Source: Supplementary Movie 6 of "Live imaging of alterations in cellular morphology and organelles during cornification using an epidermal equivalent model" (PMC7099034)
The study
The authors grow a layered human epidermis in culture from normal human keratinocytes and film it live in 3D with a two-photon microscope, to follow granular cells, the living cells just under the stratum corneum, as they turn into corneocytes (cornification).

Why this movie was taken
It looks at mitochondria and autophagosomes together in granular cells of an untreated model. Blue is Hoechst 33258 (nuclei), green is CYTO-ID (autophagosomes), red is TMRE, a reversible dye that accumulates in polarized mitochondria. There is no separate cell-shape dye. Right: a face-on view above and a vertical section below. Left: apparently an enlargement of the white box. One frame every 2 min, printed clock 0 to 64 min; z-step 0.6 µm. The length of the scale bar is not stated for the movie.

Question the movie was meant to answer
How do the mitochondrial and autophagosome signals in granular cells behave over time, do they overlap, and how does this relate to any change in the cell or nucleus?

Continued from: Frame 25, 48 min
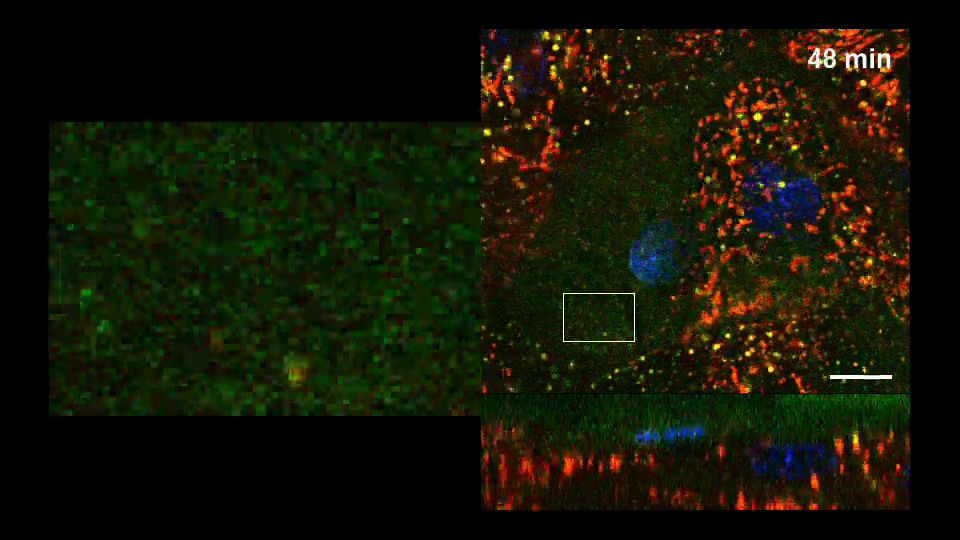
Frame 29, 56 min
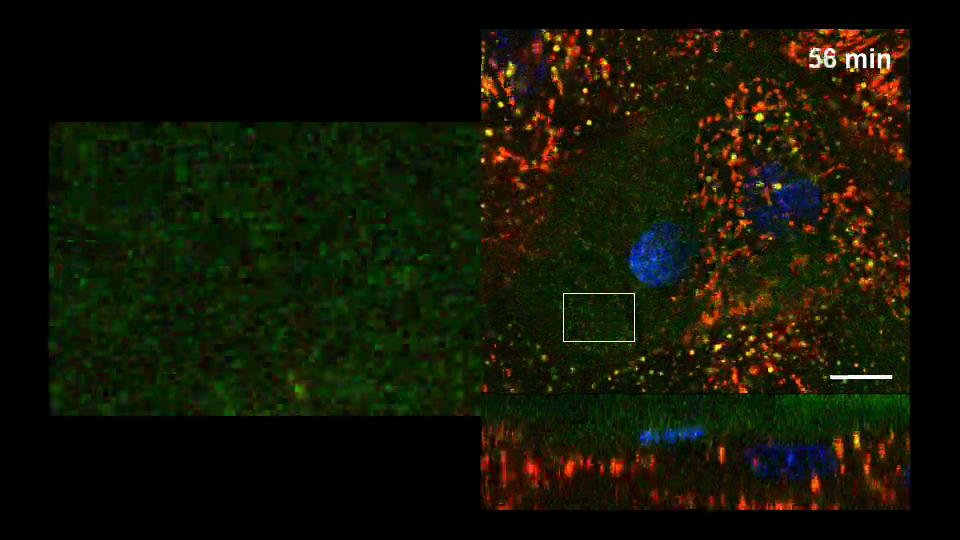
The dying granular cell is in a quieter phase: its flattened nucleus keeps much the same width, thickness and height in the vertical section, and no TMRE-positive mitochondria return, now 40 minutes after the loss. Collapse therefore seems largely complete, while the DNA outlasts both mitochondrial potential and most of the cell's height. Nuclear degradation, which in epidermis involves DNases, is probably a slower step and is not yet visible here.

Face-on, Hoechst dims in this nucleus by 54 min and brightens at 56 min, just as the energized neighbour's nucleus and some of its mitochondria dim. Opposite changes in a higher and a deeper cell fit a slight rise of the tissue plane being viewed, not chromatin condensation or a new depolarization.

The boxed vesicle with both signals stays in place until 54 min and nearly vanishes with that shift, which supports its belonging to the cell beneath. It is thus poor evidence for late mitophagy in the dying cell.

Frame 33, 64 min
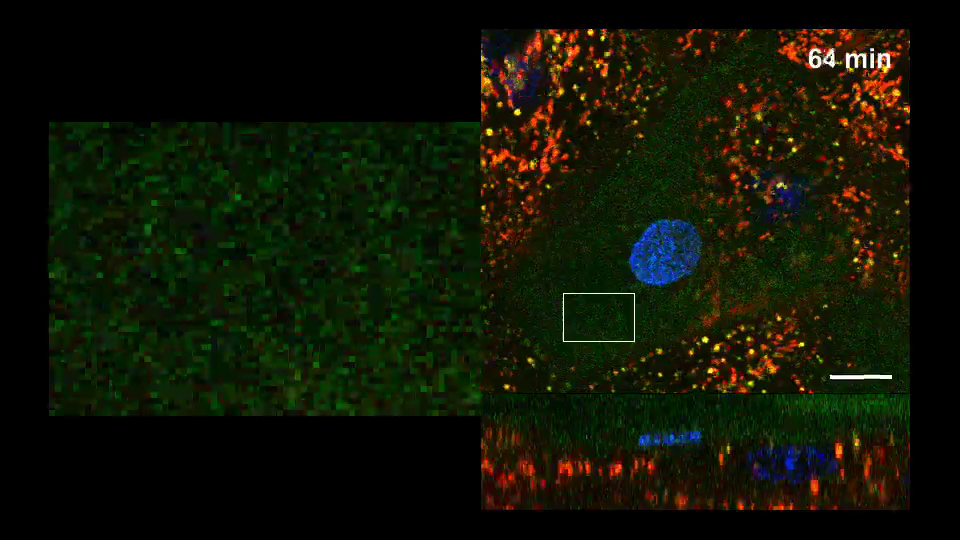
The dying granular cell ends the movie flattened and without mitochondrial potential, but with its DNA still present. By 60 min Hoechst fills a complete, sharply edged oval nucleus, including the side that had faded, while the neighbour's nucleus and mitochondria dim. Both persist in the vertical section, so the plane has shifted relatively upward and the neighbour has not depolarized. The dying nucleus was therefore tilted, not degraded. TMRE is still absent 48 minutes after its loss.

This higher plane also shows the dying cell's cytoplasm around its nucleus, where diffuse CYTO-ID remains about 1.6 times its level at the start but few bright puncta are left. The puncta were therefore not simply hidden just above the earlier plane; vesicle clearance, or dye release as acidity or membranes fail, now seems likelier.

Overall, sudden depolarization came first, then nuclear rounding, collapse with a rise in diffuse CYTO-ID, and loss of puncta, with no preceding autophagic burst. Autophagy may still assist, but bulk mitophagy does not explain the TMRE loss. DNA degradation lies beyond this movie.

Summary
Granular cells are the last living keratinocytes before the stratum corneum, and cornification turns each into a flat, dead corneocyte. From 0 to 14 min the central cell was energized: short, mobile mitochondria held TMRE among scattered CYTO-ID vesicles around a faintly stained nucleus. Between 14 and 16 min nearly all its mitochondria lost TMRE, leaving a haze that thinned by 24 min, while neighbours stayed polarized. A cell-wide trigger, perhaps calcium entry or permeability transition, is probable but was not measured. The nucleus then rounded up, becoming about 40% taller by 22 min, and its Hoechst rim sharpened. Mainly from 28 to 33 min it flattened to a thin plate and living mitochondria beneath rose, so the cell itself probably collapsed in height. Diffuse CYTO-ID rose by about half in the same minutes, and CYTO-ID puncta became scarce from 33 to 38 min. At 64 min the nucleus was flat, intact in outline and strongly stained, and no mitochondrial potential had returned. The movie therefore shows early cornification, before visible nuclear degradation.

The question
The movie answers this partly. It shows the order of events clearly: TMRE loss (14 to 16 min), nuclear rounding (18 to 22 min), collapse with rising diffuse CYTO-ID (28 to 33 min), then loss of puncta (33 to 38 min). Before the loss, most CYTO-ID vesicles lay apart from mitochondria (0, 7 and 14 min), and the mitochondria, already short, did not become measurably shorter or rounder. One boxed body carried both signals from 4 min, but still held both when mitochondria depolarized, so it was probably a vesicle holding both dyes. No autophagic burst preceded the loss, so bulk mitophagy does not explain it. Whether autophagy removes the depolarized mitochondria remains unanswered, because TMRE cannot report them. This is one cell. Another movie of the study, with similar but unlabelled channels and a treatment I do not know, repeats the nuclear rounding, collapse and Hoechst rise, but its mitochondrial signal fades over about ten minutes.

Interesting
First, the nucleus becomes taller before it is flattened. It may swell, or be released from tension that had kept it flat; in cultured rat keratinocytes actomyosin remodelling is needed for nuclear shrinkage (PMC8184862). I am fairly confident of the shape change, not of the cause. A nuclear-volume reporter with cytoplasmic calcium imaging and actomyosin inhibition would test it.

Second, depolarization stays within one cell, and collapse follows about 12 minutes later. One trigger may start both, or energy failure may cause the volume loss. I am confident of the order here, not of causation. Imaging calcium, TMRE and a volume dye together, then depolarizing single cells, would separate these.

Third, total Hoechst signal in the vertical section about doubles, mostly between 20 and 30 min, before the nucleus is thinnest. Packing the same DNA into less height explains the later brightening but not this rise, so easier dye entry or more accessible DNA is likelier. Diffuse CYTO-ID then rises while puncta are still present, which suggests concentration by volume loss, perhaps with leakage. My confidence is moderate, because display scaling can understate dim signal; a histone reporter, an inert cytosolic dye and a pH sensor would test it.

